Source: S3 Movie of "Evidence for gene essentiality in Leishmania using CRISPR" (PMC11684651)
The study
The authors use a CRISPR method in which Cas9 and the guide RNA are stably expressed from a plasmid to target 22 genes of the parasite Leishmania, test which genes promastigotes (the form grown in culture) can live without, and examine the mutants obtained.

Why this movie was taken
It is one of five movies of living Leishmania mexicana promastigotes in culture, one of wild type and four of gene-targeted lines, made alongside a tube swimming assay. This one shows the null mutant of LmxM.34.4010 (PKAC1, protein kinase A catalytic subunit isoform 1), with both gene copies disrupted by an inserted bleomycin resistance gene. PKAC1 is listed among the flagellar genes studied. Single panel, transmitted light, no fluorescent marker; recorded with a Nikon TE200 inverted microscope and a Coolpix 990 digital camera. No scale bar or clock is printed, and the frame interval is not stated. The file has 600 frames.

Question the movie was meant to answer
How do promastigotes lacking PKAC1 move in culture, and does their motility differ from that of wild type?

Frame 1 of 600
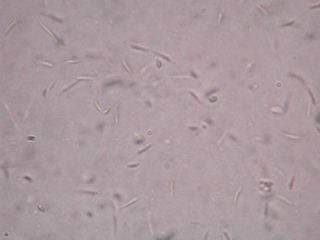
These are Leishmania mexicana promastigotes suspended in culture medium, each normally driven by one flagellum emerging from the flagellar pocket at the anterior end. Inside it, dynein motors slide the microtubule doublets of the axoneme. In other work on Leishmania, symmetrical waves running from flagellar tip to base pull the cell forward flagellum first, while asymmetric base-to-tip beats turn it [PMC7595685], so swimming depends on which beat is running and how often it switches. Protein kinase A phosphorylates target proteins; purified Leishmania PKAR1/PKAC1 is activated by nucleosides such as inosine and not by cAMP [PMC10959531], and an earlier partial knockout of this gene in L. mexicana slowed swimming [PMC6615630]. These cells lack PKAC1 altogether, so the movie tests whether beating and forward swimming survive without it.

The mutants have kept the slender promastigote body: most are narrow and spindle-shaped, they lie at many angles and depths, and few touch one another. Some bodies taper into a faint thread that is probably the flagellum, but its length cannot be judged at this resolution. A few compact, rounded forms and one small granular cluster could be rounded-up or dying cells, or elongated cells seen end-on. A dark oblong speck at the left, two small rings and two dark smears are marks in the optics, not parasites, since they sit in the same places in the wild-type movie. Losing PKAC1 has therefore not abolished normal body form, but a single frame cannot show whether the cells swim.

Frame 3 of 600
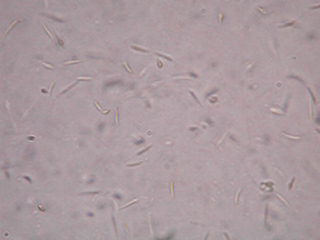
The PKAC1-null cells are tilting and pivoting, but over these first moments they hardly change place. One short, dark cell in the left half has become a compact dot beside its slender neighbour. Another, below the centre, has done the reverse, lengthening from a stubby body into a thin rod. Both have probably swung relative to the focal plane, which supports the end-on explanation for at least some of the compact forms noted earlier.

No cell followed moves more than about an eighth of a body length, and the typical shift is nearer a twentieth, which is little more than the uncertainty in locating a cell. The tilts differ from cell to cell, so bulk flow alone does not explain them. Flagellar beating or Brownian motion could; no waveform is resolved, so this moment does not show whether axonemal dynein is working without PKAC1. The interval is too short to judge sustained swimming.

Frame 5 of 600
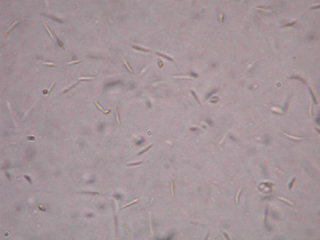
A few PKAC1-null cells turn almost in place while most of the population stays put. In the upper left, one slender cell swings about 20 degrees toward its neighbour's orientation, mostly in one step, then nearly stops. The cell beside the granular cluster makes a similar early pivot, and one near the top right edge turns and looks longer slightly later. Because the turns are separate and unsynchronised, they are unlikely to come from flow alone. For a rod this long, thermal rotation in under a second should be only several degrees, so flagellar beating is the likelier cause if the interval was that short. Brief base-to-tip beats could turn cells this way, but no waveform is visible.

The compact dark cell in the left half rounds further, consistent with tipping end-on. Several cells also shift slightly in the same direction, probably by drift. None travels a body length, so sustained forward swimming remains undemonstrated, and whether this differs from wild type cannot be judged here.

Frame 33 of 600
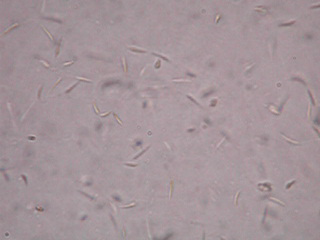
The PKAC1-null cells keep reorienting without swimming away, now through larger angles than before. Below the left centre, a slender cell swings from nearly upright to diagonal, its end meeting the adjoining pair on the way. In the lower left, two neighbouring cells hold their angle, then both turn quickly in opposite senses; one of them swings about 45 degrees within about five frames. Whole-field flow cannot turn neighbours in opposite senses, and if the interval lasted a second or two, these swings exceed thermal rotation. Base-to-tip beating or rapid switching of beat mode could produce them, though local flow from a neighbour or tangled flagella could contribute.

The compact dark cell on the left stays a dot at first, then lengthens again into a spindle, so it had tipped end-on rather than rounded up. In the last step, most cells jump sideways together by about a tenth of a body length; so abrupt a shared move is a knock to the sample or stage, not swimming or drift. No clear run of several body lengths appears. In the companion wild-type movie, many cells cross a body length or more in a stretch this long, so the lack of progress here points to poorly sustained tip-to-base beating in the mutant.

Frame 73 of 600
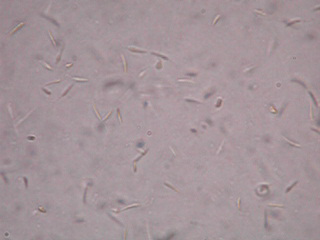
The PKAC1-null cells still rock and pivot around nearly fixed positions, and some swings now reverse. On the right, a curved slender cell flattens toward horizontal, then returns close to its starting angle. A faint thread, almost certainly its flagellum, trails from one end in several moments, so this mutant can still build a long flagellum. Below the centre, one cell tips steeply, shortens, then lengthens again at a new angle against its neighbour, having swung roughly a right angle.

The most telling turn is made by an isolated cell nearby. It stands upright, its upper end bends over, and within about eight frames the whole body swings roughly 60 degrees, staying near full length, so tipping out of plane does not exaggerate it. It then holds the new angle, partly swings back and turns again. If these frames are a few hundredths of a second apart, as the pace of the wild-type cells suggests, thermal rotation is far too slow for this, so a brief burst of bending or beating is likely, even though no wave is resolved. A small knock to the sample occurs midway, but the bend begins before it. Slower, smaller wobbles could be thermal. Again, no cell clearly swims several body lengths.

The granular cluster abruptly becomes a persistent ring. It is probably a single rounded or coiled cell, or a clump, that flipped over; swelling of a dying cell is possible.

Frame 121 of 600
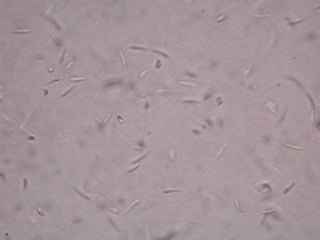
The PKAC1-null cells still turn on the spot, and over this longer interval their turns do not add up to travel. In the upper left, one cell swings about 40 degrees to horizontal early on, then holds that angle. In the lower left, a near-upright cell goes through a hooked shape before straightening along a diagonal, its centre barely shifted. The hook suggests active bending, perhaps a flagellum held at an angle to the body, but tilt out of focus could also produce it.

In the left-hand cluster, one cell swings steeply upright and then returns, so reversing turns continue. Below the centre, two cells that met at a bend end up nearly parallel, while on the right and near the top, files of cells stay almost end to end. Contact or tangled flagella may restrain some cells, yet isolated ones do not travel either, so tethering to neighbours is unlikely to be the whole explanation. Weak, poorly sustained propulsive beating remains my guess.

The ring now looks more like a crescent, favouring a tilting object over a swelling cell.

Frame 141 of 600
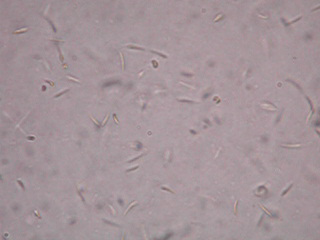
The PKAC1-null cells are still tumbling in place, with some turning out of the focal plane as well as within it. In the left-hand cluster, a tilted spindle foreshortens to a dot, then re-emerges leaning the opposite way. Just above, one cell swings through upright to the opposite diagonal and then partly returns, while its neighbour levels out and stays there. A cell on the right also levels, overshoots slightly and settles. Unsynchronised turns of this size still suggest intermittent, asymmetric beating, though no waveform is visible.

Two cells touching at one end keep their V shape while the adjacent cell pivots freely. They may be stuck together or be late-dividing daughters still joined at the posterior.

Near the end, most cells jump sideways together by less than a tenth of a body length, against marks fixed in the optics. So small and shared a move is a knock to the sample or rocking fluid, not motility. Beyond it, no cell clearly swims away.

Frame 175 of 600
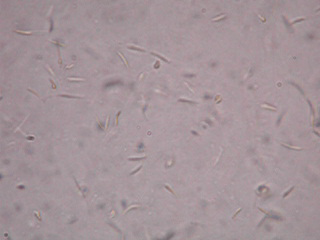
The PKAC1-null cells keep pivoting independently without swimming away. Below the centre, two nearly parallel cells turn in opposite senses, the lower steepening first and the upper then levelling. On the right, the cell that had levelled holds still, then tips abruptly to about 20 degrees and stays there.

In the left-hand cluster, the compact dark form lengthens into a spindle, shifting by about half a body length, while its neighbour levels. Thin threads, probably flagella, extend from both and converge, so contact could be restraining them. Another levelling cell in the upper left shows a nearly straight thread about as long as its body. A flagellum beating with large amplitude should look wavy or blurred into a fan, so this one was probably idle or beating weakly at that moment. This weakens the case for beating behind every turn: without a known interval, thermal rotation may explain more of them.

The V-shaped pair narrows, so its joint can flex.

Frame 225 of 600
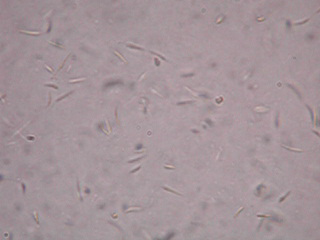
The PKAC1-null cells keep changing orientation independently without directed swimming. Below the centre, a slender cell swings quickly through horizontal to the opposite tilt, wavers near level, then returns most of the way. Its return covers about 30 degrees within some ten frames, without foreshortening. Judged by the pace of wild-type swimmers, that is under a second, too fast for thermal rotation of a body this long, so a brief, weak beat is likelier for this turn. In the left-hand cluster, a spindle steepens gradually, then eases back. On the right, an out-of-focus cell first leans over, then rotates steadily to upright, while the curved cell nearby hardly turns. Slower turns such as these could be thermal.

Another cell in that cluster becomes nearly upright as its centre shifts by most of a body length, one of the larger displacements so far, but no sustained run follows. At the left edge, a short dark cell flips upright in one step and stays there. A faint thread, probably flagellum, leaves it at a sharp angle toward a neighbour, so tethering is possible.

A compact, crescent-like form below the centre abruptly lengthens into a spindle, indicating that it was a cell tipped toward the viewer.

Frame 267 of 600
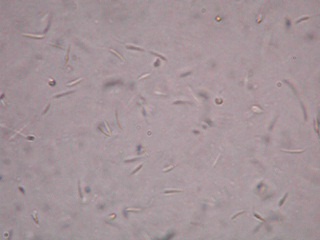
The PKAC1-null cells keep tilting and turning but gain no ground, and much of this motion carries them through the focal plane. Near the top, one spindle shortens to a dot and stays that way, while another lengthens, then foreshortens again. In the left-hand cluster, two spindles come together, first form an elongated pair, then shrink to one compact spot, probably because both tipped end-on while touching.

Below the centre, a slender cell levels gradually. On the right, an out-of-focus cell tips from upright early and holds that angle. These irregular turns fit thermal rotation or feeble beating. The two end-to-end cells on the right straighten into one arc as the lower one moves away from its edge neighbour, suggesting that their ends or flagella are attached.

Cultured wild-type promastigotes average about 18 micrometres a second in other work [PMC8238501], close to two lengths of their roughly 10-micrometre body [PMC6333917]. In the wild-type movie of this set, over a third of 30-frame stretches carry a cell more than a body length; here almost none do, so propulsion is severely reduced. The short cell at the left edge, which had flipped upright, tips back.

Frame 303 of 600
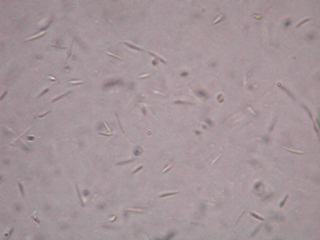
The PKAC1-null cells still reorient one by one without making headway. In the left-hand cluster, the compact spot sends out a spindle, which then separates from a small bright form and ends about a body length away. This supports the idea that two cells had tipped end-on while touching, and shows that their contact was temporary. Just below, a near-upright cell passes through a hooked shape and levels out. The hook could be active bending or an angled flagellum, but tilt remains possible.

In the lower right, one spindle steepens and stays steep, while its neighbour levels and then tilts back. A slender cell below the centre likewise levels and returns. Such irregular turns still fit thermal rotation or feeble beating, since neither reversals nor brief displacements build into a run.

Near the top, the cell I said stayed a dot lengthens again, so it had tipped end-on. On the right, the lower cell of the end-to-end pair swings back against its edge neighbour, making lasting contact or flagellar attachment there more plausible.

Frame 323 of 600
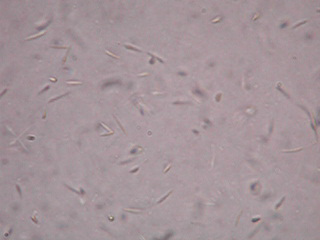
The PKAC1-null cells go on turning about their own centres, and the best-resolved flagellum shows no sign of driving the turn. On the right, the curved cell rotates gradually from a slight downward slope through level to an upward one. A thin thread, almost certainly its flagellum, extends from one end toward the edge group in a smooth line without visible waves. This suggests an idle or weakly beating axoneme, though fast beats could be missed.

In the lower left, a near-upright cell swings gradually to a diagonal, while below the centre another steepens from nearly level. In the lower right, a spindle levels late, then shortens and tips the opposite way. In the left-hand cluster, a levelled cell foreshortens into a small upright form. These unsynchronised turns still fit thermal rotation or feeble beating.

Just right of centre, a ring-like form becomes a solid bean shape, favouring a turning cell or particle over swelling. Apart from shared jitter, no cell makes a swimming run.

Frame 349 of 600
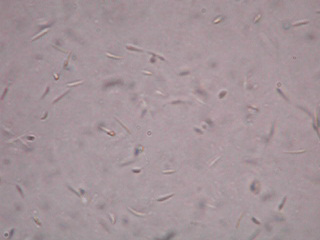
The PKAC1-null cells still wander in orientation, and their turns cancel out rather than build into travel. Right of centre, a pale slender cell swings gradually from near-upright almost to level, then falls back to a diagonal, its centre moving only slightly. The curved cell on the right loses the upward tilt it had gained, its faint flagellum still without visible waves. These reversals fit thermal rotation at least as well as feeble beating; steady propulsion should produce a run.

Tipping out of plane continues. In the left-hand cluster, a small spindle lengthens, levels, shrinks to a dot and reappears as a short, bent form, while a bright dot below the centre opens into an upright cell. A ring on the right alternates with a short rod, so it is probably a tilting, partly defocused cell.

The V-shaped pair closes until its members nearly overlap but does not come apart, consistent with a flexible attachment, though one partner may simply have tipped behind the other.

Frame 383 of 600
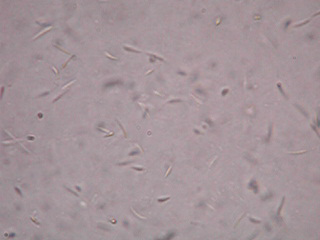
The PKAC1-null cells still turn without travelling, but one turn is steadier than most. Below the centre, a cell swings from almost level to about 60 degrees, mostly the same way but with small setbacks, its centre barely displaced. If this took about a second or two, thermal rotation would rarely turn a level cell so far, so a weak asymmetric beat remains plausible. The cell looks shorter than its neighbours, however, so it is probably tipped out of plane, where its apparent angle changes faster and thermal rotation could contribute more.

In the left-hand cluster, one cell levels while another lengthens, then shrinks to a dot, so tipping out of plane continues. A neighbouring overlap near the centre separates into a dark level cell and a bright curved one. In the lower right, the old ring turns into a dark, lobed clump, so it is more likely a few cells or debris held together than one swelling cell.

The V-shaped pair reopens with its ends apparently still touching, strengthening the case for a flexible attachment. No cell makes a swimming run.

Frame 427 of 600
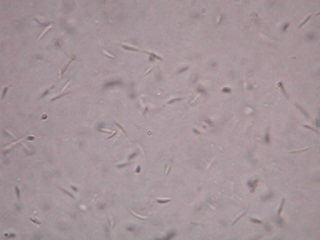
The PKAC1-null cells keep turning about nearly fixed centres, and the turn I called steadier than most did not persist. That cell, below the centre, goes almost upright, falls back to about 40 degrees, then steepens again. A sustained asymmetric beat should keep turning it one way, so this favours thermal rotation or, at most, intermittent beating.

Near the centre, another cell turns roughly a right angle in one sense, through level to a steep opposite tilt. It foreshortens on the way, so tipping out of plane probably exaggerates the turn. On the right, the lower edge cell quickly swings away toward level and returns only partway, one end staying near its neighbours, as flagellar contact or attachment there would allow. The curved cell beside it hardly changes, and its faint flagellum shows no visible waves.

Elsewhere, a level cell abruptly tips into a compact upright form, while a dot opens into a spindle. No cell makes a swimming run.

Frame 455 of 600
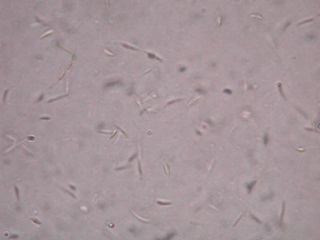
The PKAC1-null cells keep tumbling about nearly fixed centres, and the change now is mostly tilt through the focal plane. In the left-hand cluster, a dot opens into a diagonal spindle, closes to a dot, re-emerges leaning the opposite way and then settles level. Below the centre, a compact cell shrinks to a dot, then opens into an upright spindle almost end to end with a paler cell. Other spindles near the centre and bottom do the reverse, ending as dots. This unsynchronised wandering again fits thermal rotation or feeble beating.

The curved cell on the right, long nearly level, abruptly foreshortens late into a short crescent, so it was not firmly held in plane; an active bend could contribute, but tipping is simpler. In the upper left, one elongated form resolves into separate segments joined by thin threads, probably cells with touching or overlapping flagella. No cell makes a swimming run.

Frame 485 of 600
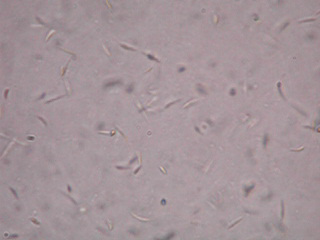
The PKAC1-null cells keep tipping and turning about nearly fixed centres, and one turn is traceable from nearly level to end-on. The spindle near the bottom tilts and shortens step by step to a compact dot, then stays compact with little displacement. Turning this orderly could reflect a weak asymmetric beat, but one such path can also arise from thermal rotation, and no flagellar wave is visible.

Below the centre, the upright spindle beside the paler cell holds still, abruptly foreshortens, re-emerges level and then swings to a short opposite diagonal. Its centre stays close to its neighbours, so restraint by flagellar contact is possible. A small isolated cell nearby rocks from steep to diagonal and back twice, the kind of reversal that argues against sustained beating.

The upper-left file of joined segments shortens late, suggesting its arrangement is loose rather than rigid. The curved cell on the right partly re-lengthens, favouring tipping over bending. No cell makes a swimming run.

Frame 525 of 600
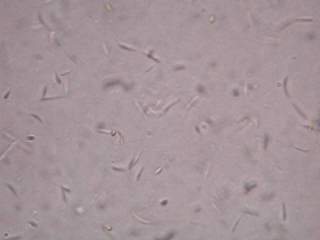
The PKAC1-null cells still tip and turn on the spot, and the near-bottom spindle shows its end-on pose was only temporary. It opens abruptly from a dot to level, holds, swings through a diagonal, then shortens again, its centre barely moving. Such reversals weaken the idea that its earlier orderly turn came from a sustained asymmetric beat.

The curved cell on the right lengthens, collapses to a compact spot, then re-extends almost straight and sloping the other way, so tipping explains its changing curvature better than a held bend. Its tapered end now seems to point away from the edge group; if it flipped end for end, its flagellum was not firmly anchored there. Just above, the upper cell of the end-to-end pair shifts about a third of a body length, but no run follows. The small ring it leaves is a mark in the optics, not a rounded parasite.

Near the top right, a dark granular form opens into a pale upright spindle. Thermal rotation or feeble beating still suffices for the slow turns; no cell makes a swimming run.

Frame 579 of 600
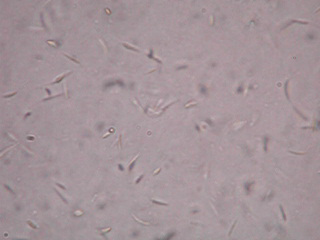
The PKAC1-null cells are still tipping and turning about nearly fixed centres as the movie nears its end. Below the centre, a compact dark cell opens steadily into a nearly level spindle and stays there, its centre barely displaced. Its close neighbour higher up holds steep, swings abruptly level, then falls back to a shorter diagonal, while another levelled cell shrinks to a dot. Such mixed slow, fast and reversing turns again fit thermal rotation or feeble beating.

At the left edge, the short steep cell lengthens toward level, a faint straight thread, probably its flagellum, extending from one end. In the left-hand cluster, two spindles merge into one diagonal line with fine threads at both ends, probably aligned cells with unwaving flagella. In the lower left, a touching pair goes from a V to nearly parallel, so any attachment is flexible.

No cell makes a swimming run. The mutants evidently keep long flagella but show little propulsion, whereas wild-type cells filmed in the same way swim in long smooth paths. Crediting that difference to PKAC1 loss still needs rescue by an added-back gene.

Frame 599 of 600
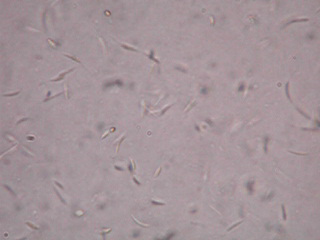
The PKAC1-null cells end the movie as they began, turning and tipping almost where they are. Below the centre, a steep cell swings down to level, pauses, then tips to the opposite diagonal, about a right angle in one sense with its centre barely displaced. On the left, a compact cell lengthens while turning from upright to a shallow slope; it shifts roughly half a body length, but no run follows. Meanwhile, a lower-right spindle flattens and one right of the centre steepens, so the turns remain unsynchronised.

The steep spindle I treated as one cell below the centre now separates into a dark and a pale form, so it was probably two overlapping cells, and some of its apparent swings may have been changes in overlap.

Across the movie, the mutants keep slender bodies and apparently flagella, but show no sustained swimming. Over 15 frames a typical mutant moves less than a tenth of a body length, against almost half for wild type filmed in the same way, and its path wanders like diffusion instead of holding a course. PKAC1 is therefore probably needed for effective, sustained beating, perhaps through phosphorylation of flagellar proteins; neither waveform nor phosphorylation is visible here.

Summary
*Leishmania* promastigotes normally swim flagellum first, as axonemal dynein drives waves from flagellar tip to base; base-to-tip beats reorient them. Here, cells lacking PKAC1 keep slender bodies, and some show long, thread-like flagella, but they do not swim. Times are given as frames because the interval is unstated.

From frame 3 onward, cells tilt and pivot independently. By frames 33-141, turns are large and often reverse, and many cells tip end-on and lengthen again. The steadiest turn (frame 383) falls back by frame 427. The visible flagella show no waves (frames 175, 323, 349, 579).

Between frames 1 and 599, cells in the lower part drift together by about one body length and those higher up by less, each also wandering on its own. The specks that stay put are marks in the optics, so slow flow and slow stage creep cannot be fully separated, but neither is swimming. Once this shared drift is removed, the wandering grows with time as diffusion does. Cells lying in the focal plane typically turn only about 6 degrees in 30 frames, as thermal rotation would give. A few turns are too fast for that, notably one of about 60 degrees in some eight frames after the cell's end bent (frames 36-43), so occasional weak bending or beating probably survives.

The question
The movie shows clearly how these promastigotes move: they reorient and drift, with no sustained directed swimming by any cell I could follow. Frames 1, 121, 303, 427 and 599 show this best, because many of the same neighbours remain together throughout.

Set beside the wild-type movie made in the same way (S1), motility differs strongly. In 15 frames a typical tracked wild-type cell moves almost half a body length, a mutant less than a tenth. Over a third of 30-frame stretches carry a wild-type cell more than one body length; in the mutant this is about one in a thousand. If wild type here swims near the published mean of 18 micrometres a second [PMC8238501], frames are a few hundredths of a second apart and the whole movie lasts tens of seconds at most, too little to reveal very slow swimming. The loss fits an earlier L. mexicana line with a partial knockout of this gene, which swam more slowly [PMC6615630]. The beat itself is unresolved, and attributing the defect to PKAC1 still needs an add-back line and a check that the cells are viable.

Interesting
1. Some mutants apparently build long flagella that look straight and unwaving (frames 175, 323, 579). PKAC1 may act on beating more than on flagellar assembly. Confidence: moderate for flagellar presence, low for mechanism. Test with high-speed imaging, electron microscopy of the axoneme, phosphoproteomics, and add-back of active or kinase-dead PKAC1.

2. A pair in the upper part of the field stays almost end to end from frame 1 to 599, the V-shaped pair near the centre-left flexes without clearly parting, and at the left edge pale cells come to radiate from one point (frames 480-599). These may be daughters that failed to separate, perhaps because weak beating cannot pull them apart, or cells with adhering flagella. Confidence: high for persistence of the upper pair, low for cause. Test by staining nuclei, kinetoplasts and flagella, and by following divisions.

3. The mutants turn less than another line that makes no headway. CMF6-null cells (S2) also fail to cover a body length in 30 frames, yet in-plane cells turn about 24 degrees in that time, against about 6 here. PKAC1 loss may therefore quieten the flagellum, whereas CMF6 loss may leave it beating without coordination. Confidence: moderate for the difference, since few CMF6-null cells were followed; low for the cause. Test by comparing rotation with fixed and ATP-depleted cells at a known frame rate.

